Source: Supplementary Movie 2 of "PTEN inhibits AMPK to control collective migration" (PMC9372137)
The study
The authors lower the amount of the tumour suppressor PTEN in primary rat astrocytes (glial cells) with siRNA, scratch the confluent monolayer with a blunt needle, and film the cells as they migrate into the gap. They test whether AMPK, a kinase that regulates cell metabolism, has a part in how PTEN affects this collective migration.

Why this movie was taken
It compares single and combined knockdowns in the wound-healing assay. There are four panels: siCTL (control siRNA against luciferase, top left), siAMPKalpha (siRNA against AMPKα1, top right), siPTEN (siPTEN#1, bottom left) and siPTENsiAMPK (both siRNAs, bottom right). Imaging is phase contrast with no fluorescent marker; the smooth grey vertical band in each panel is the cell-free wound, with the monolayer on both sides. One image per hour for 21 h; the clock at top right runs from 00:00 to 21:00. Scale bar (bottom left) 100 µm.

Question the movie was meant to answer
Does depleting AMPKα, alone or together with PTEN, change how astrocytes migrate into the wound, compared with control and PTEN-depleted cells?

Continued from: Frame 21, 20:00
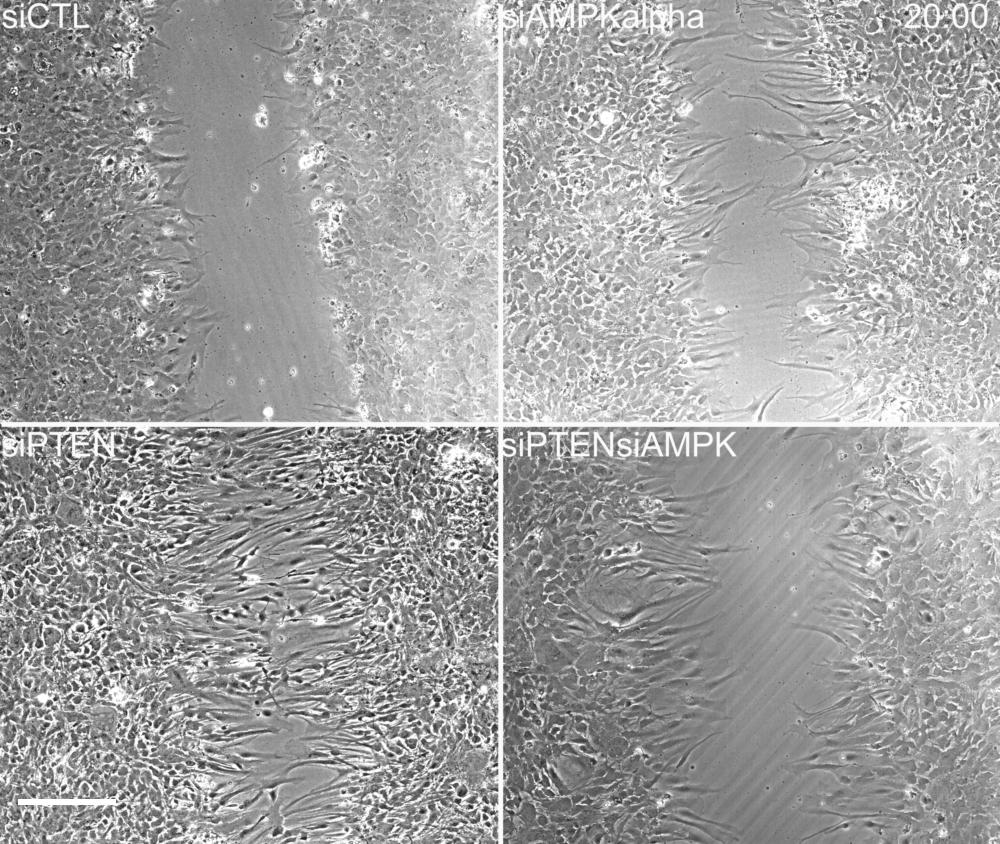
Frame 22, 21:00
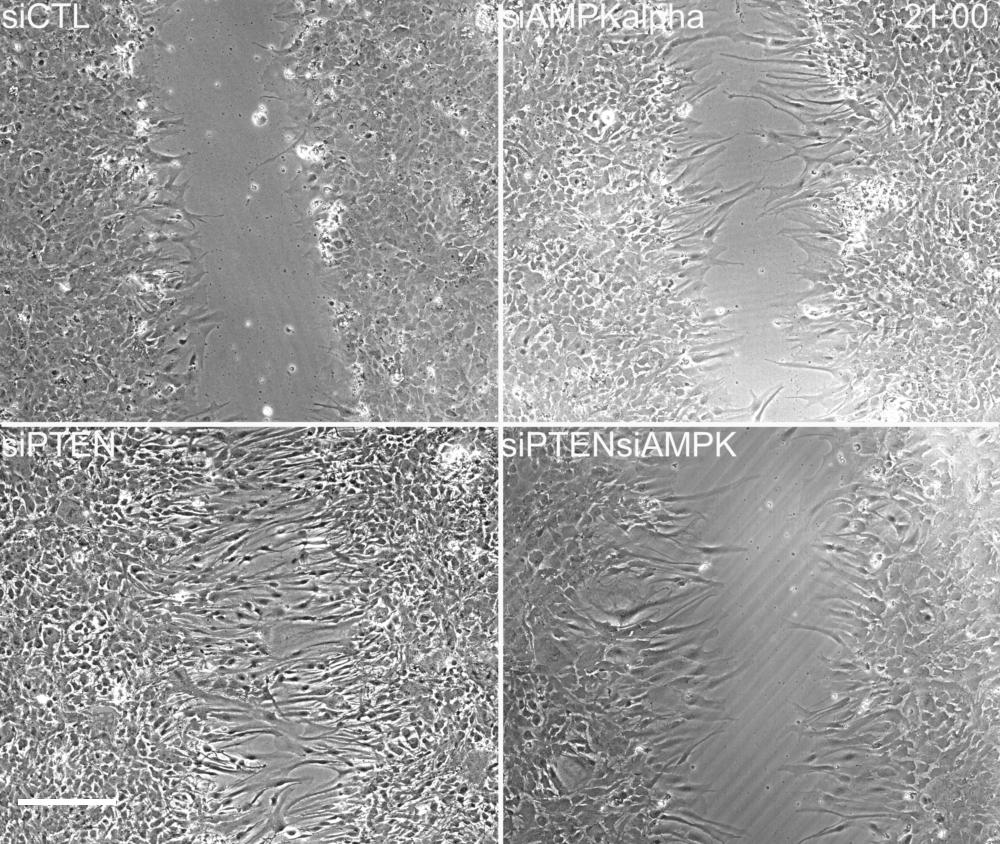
The PTEN-depleted astrocytes are finishing closure: broad, flattened cells and processes now cross more of the lower pockets, leaving small lamella-rimmed openings, while the cells above stay aligned along the old direction of migration. The monolayer has therefore not yet returned to cobblestone packing. Several bright cells seen among them at 20:00 have lost that shape and others have appeared, which fits brief mitotic rounding, though daughters cannot be traced.

One double-knockdown leader lengthens by roughly 15-20 µm and others by 10 µm or less, while the fronts as a whole edge in by a few micrometres each. AMPKα1-depleted leaders hardly change, leaving their lower gap open. Control margins stay put, and clearer contrast confirms a cobblestone sheet behind the previously hazy edge.

By 21 h, only siPTEN has nearly closed, having covered about 170 µm. The double-knockdown sheets have covered about 135 µm of a wider wound, more than AMPKα1 depletion alone (about 90 µm) or control (about 45 µm). AMPKα1 loss thus slows the PTEN-loss advance without removing it, possibly by limiting energy supply or actin and adhesion turnover. Replicates must test this.

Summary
A scratch turns confluent astrocytes into two opposing sheets with free edges. In other work, integrin, Cdc42 and Par6-PKCζ signalling polarises astrocytes at the edge (PMC10883850), and N-cadherin holds leaders and followers together; none of these is labelled here. In all four conditions, cells send processes into the gap and bodies follow to different degrees.

PTEN-depleted cells polarise early, at 03:00. By 06:00 several rows are elongated and the wound has narrowed from about 175 to 100-105 µm. Opposing cells appear bridged by 11:00, merge across most of the gap by 17:00 and nearly close it by 21:00, still aligned. Prolonged PIP3 signalling is a probable cause.

Averaged along the fronts, the gap narrows over 21 h by roughly 45 µm in control, 90 µm in siAMPKalpha, 135 µm in the wider double-knockdown wound and 170 µm in siPTEN, where closure sets the limit. Double-knockdown cells advance steadily, by about 6-7 µm of gap per hour, and never stall. Cells look about half as large against this scale bar as in the companion siCTL/siPTEN movie, so absolute distances may be off by about two-fold; comparisons between panels are unaffected.

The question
Yes for direction, with limited certainty. AMPKα1 depletion alone does not block polarisation or protrusion: these cells advance further than control, and some leaders converge by 20:00-21:00. Added to PTEN depletion, it slows migration most in the first hours: the double-knockdown gap narrows by about 40 µm by 06:00 against about 70 µm in siPTEN, and by about 100 against 140 µm at 14:00. That wound began about 1.4 times wider, so the open gap at 21:00 exaggerates the deficit, and the double knockdown still covers more distance than siAMPKalpha or control. AMPKα1 loss therefore seems to blunt the PTEN-loss advance without abolishing it. The slow control is not unusual: siCTL cells close about 30% of the wound here and in the companion movie. One field per condition and no knockdown measurement still limit the conclusion. Mechanism is open; in other cells, augmented AMPK activity inhibits migration (PMC4317497), so its role may depend on context.

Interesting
1. PTEN-depleted cells seem to keep sliding between one another after meeting (17:00-21:00) and stay elongated. Contact may arrest movement poorly, or repacking may simply be slow. Interdigitation is clear, but single cells cannot be followed hour to hour and division may add cells. One early leader did respond to contact, turning its lamella along the wound (11:00-16:00). Faster filming with labelled nuclei and N-cadherin, compared with control sheets that have also met, would test this.

2. Large, flat areas ringed by curved cells enlarge or become clearer behind the double-knockdown edge (06:00-21:00), with similar flat patches in siPTEN. They could be giant, senescent or polyploid cells, or well-spread clusters that divert neighbours. Confidence is low, because boundaries are unclear. Membrane and DNA labels, plus a senescence assay, would distinguish these.

3. Concave lamellae span leaders in siAMPKalpha and rim the last siPTEN pockets (17:00-21:00). The shape suggests edge tension, perhaps actomyosin cables resisting or helping closure. The curvature is clear, but tension is moderately likely at best. Actin and phospho-myosin imaging, laser cuts and myosin inhibition would test it.

